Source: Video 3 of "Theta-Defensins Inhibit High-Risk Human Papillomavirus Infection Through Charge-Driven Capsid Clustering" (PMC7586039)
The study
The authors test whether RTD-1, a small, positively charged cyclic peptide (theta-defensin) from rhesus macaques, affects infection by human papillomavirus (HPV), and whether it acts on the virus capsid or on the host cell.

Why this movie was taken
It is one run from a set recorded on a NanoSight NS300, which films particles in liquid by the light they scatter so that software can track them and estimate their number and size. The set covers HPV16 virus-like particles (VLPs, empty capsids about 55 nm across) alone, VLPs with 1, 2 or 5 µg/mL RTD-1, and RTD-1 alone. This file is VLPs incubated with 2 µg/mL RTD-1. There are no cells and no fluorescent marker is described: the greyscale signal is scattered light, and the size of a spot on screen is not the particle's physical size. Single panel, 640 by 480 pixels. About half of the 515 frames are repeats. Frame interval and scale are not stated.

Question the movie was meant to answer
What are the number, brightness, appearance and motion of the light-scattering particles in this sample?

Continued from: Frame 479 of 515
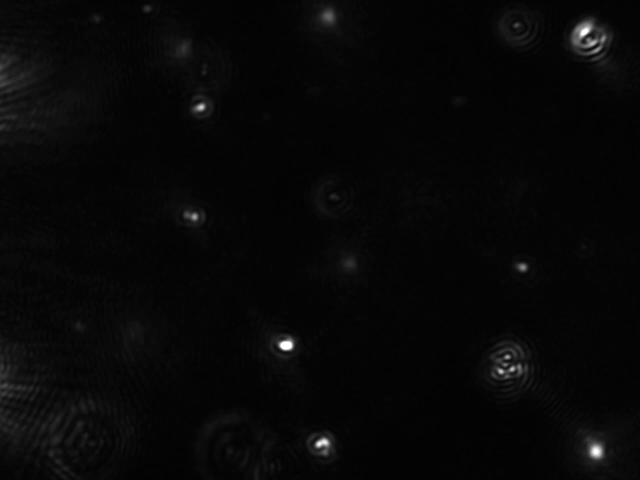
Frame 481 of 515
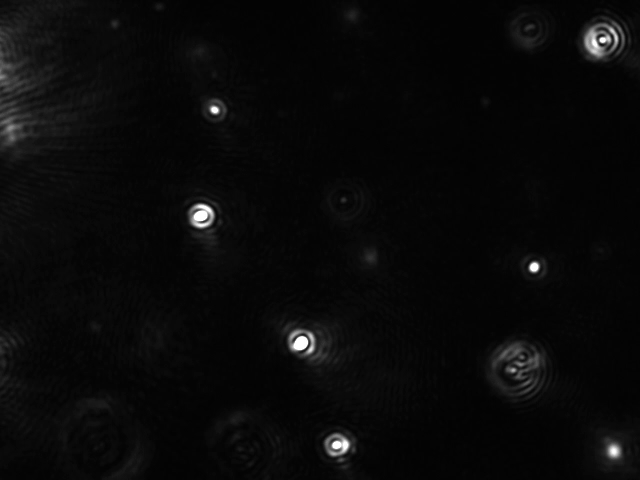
Light from the ready-made bodies keeps switching within single frames while the flow moves them only slightly, so scattering, not assembly, is changing. The clearest case is the body upstream of the mid-field ringed particle. Dim and two-lobed at first, it becomes one saturated spot in the next frame and stays intense, though nothing is seen to join it. A small turn, or interference between scattering points, would do this; two lobes don't reliably mean two units. The compact body below mid-field and the small downstream spot brighten too, as the spot at the upper edge fades, again out of step.

The lower ringed body keeps a bright rim while the points inside it rearrange, so overlap and attachment remain indistinguishable. Upstream, the upper fan now has intense patches at the edge, supporting a strong scatterer just arriving, whereas the lower fan shrinks to faint arcs, leaving its source uncertain. RTD-1's role stays untested.

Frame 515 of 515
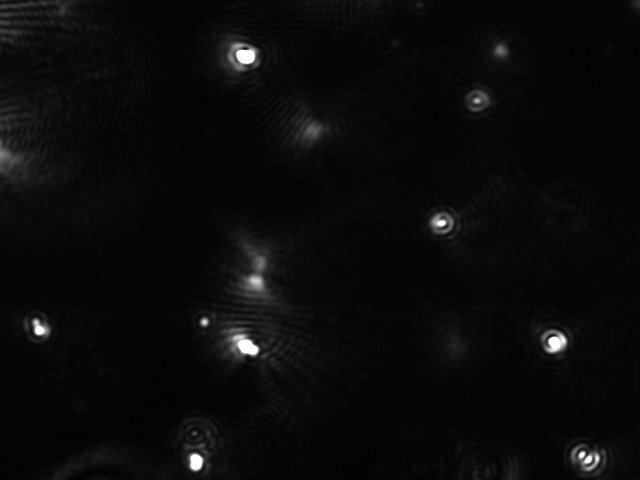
The flow delivers another parcel rich in strong scatterers, confirming that both upstream fans came from bodies just out of view: one intense body with a hazy neighbour enters above, and a cluster enters below. Within the cluster, a faint haze flares beside an intense body, draws slightly ahead of it and dims, leaving interference fringes but no sign of fusion. Near the upper edge, another hazy spot overtakes a compact one, so neighbours are still being sorted by speed.

The body I said "stays intense" soon fades to uneven lobes and then recovers, with no visible gain or loss of material. The lower ringed body resolves, as it leaves, into a trailing ringed part and a brighter leading one: the body that once followed has passed its ringed leader, so overlap fits better than fusion or a firm link.

The recording ends with ready-made, probably aggregated particles still arriving. In the companion recordings, VLPs alone give about three times as many scatterers, mostly compact, with such large bright bodies about ten times rarer. Those bodies become more frequent from 1 to 2 to 5 µg/mL, and RTD-1 alone is nearly empty. Capsids clumped by RTD-1 before filming are therefore the likeliest origin, though each condition is one run and nothing here reports what the bodies are made of.

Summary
HPV16 VLPs, about 55 nm across, were mixed with RTD-1, a small cationic peptide that could bridge capsids into clumps. Throughout, the suspension holds sparse, very uneven scatterers. Because scattering rises steeply with diameter, this range suggests aggregates among much smaller particles.

From frame 1 to 67 onward, flow carries particles through the view in one direction, so changes in number mostly reflect new fluid. Three intense bodies arrive together by frame 177 but separate at their own speeds by 203. One two-part body turns steadily over frames 203 to 263, probably a tumbling doublet. Between 277 and 307 all followed particles slip back together, then recover, probably a pressure disturbance. Beneath the flow, particles wander sideways as Brownian motion predicts (327 to 335 and throughout).

Particles repeatedly overlap and pass (15 to 38, 335 to 383, 383 to 427) without demonstrated fusion or shedding. Intense bodies are scarce near 477 and return by 515. Clumps are never seen forming, but the companion recordings point to RTD-1 as their likely cause.

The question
The movie answers most of this. About nineteen scatterers are detectable in a typical frame (usually 13 to 32), though overlap, glare and the sampled volume alter the count. Brightness runs from barely detectable to saturated (1, 183), and appearance from compact spots to rings and multi-lobed bodies (271, 383, 515). Motion is mainly directed flow (1 to 67), with speeds differing up to about 1.5-fold (335 to 383) and a brief reversal (277 to 307). Sideways wander grows in proportion to time, and the brightest particles wander about a third less than dim ones, as larger bodies should. Concentration and size cannot be calculated without the time interval, scale and sampled volume.

By the same count, VLPs alone give about 64 scatterers per frame, mostly compact, falling to about 26, 19 and 18 with 1, 2 and 5 µg/mL RTD-1. Large saturated bodies rise in the same order, from about 0.3 per frame to 1.3, 2.6 and 3.2. RTD-1 alone gives about one scatterer. Fewer, larger scatterers with more peptide are what capsid clumping predicts, but each condition is one run, and differing camera settings or focus cannot be excluded.

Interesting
1. RTD-1 probably gathers capsids into large, irregular aggregates (1, 183, 271, and the companion runs). Clumping could mask receptor-binding surfaces or alter uptake. In other work, human α-defensins inhibit BK polyomavirus mainly by aggregating it and blocking attachment, whereas HD5 acts on HPV chiefly by stabilising the capsid [PMC6755940]. I am fairly confident of dose-related clumping, less so of its composition or its effect on infection. Electron microscopy with L1 immunogold and labelled RTD-1, across doses and replicate runs, would test this.

2. Any aggregates seem stable while in view: bodies flare, dim and relobe without visible fragments (245 to 271, 427 to 477). This could mean strong bridging, perhaps electrostatic. Confidence is moderate for short-term stability and low for mechanism, since single shed VLPs may be invisible. Dilution, salt or heparin challenge, followed by light scattering and microscopy, would test reversibility.

3. Encounters seldom look sticky: particles cross and separate (335 to 427). Clumping may have finished before recording, or the surfaces may no longer attract. Confidence is low, because overlapping images need not be contacts. Recording without flow immediately after adding RTD-1, with two differently labelled VLP pools, would show whether and when capsids join.

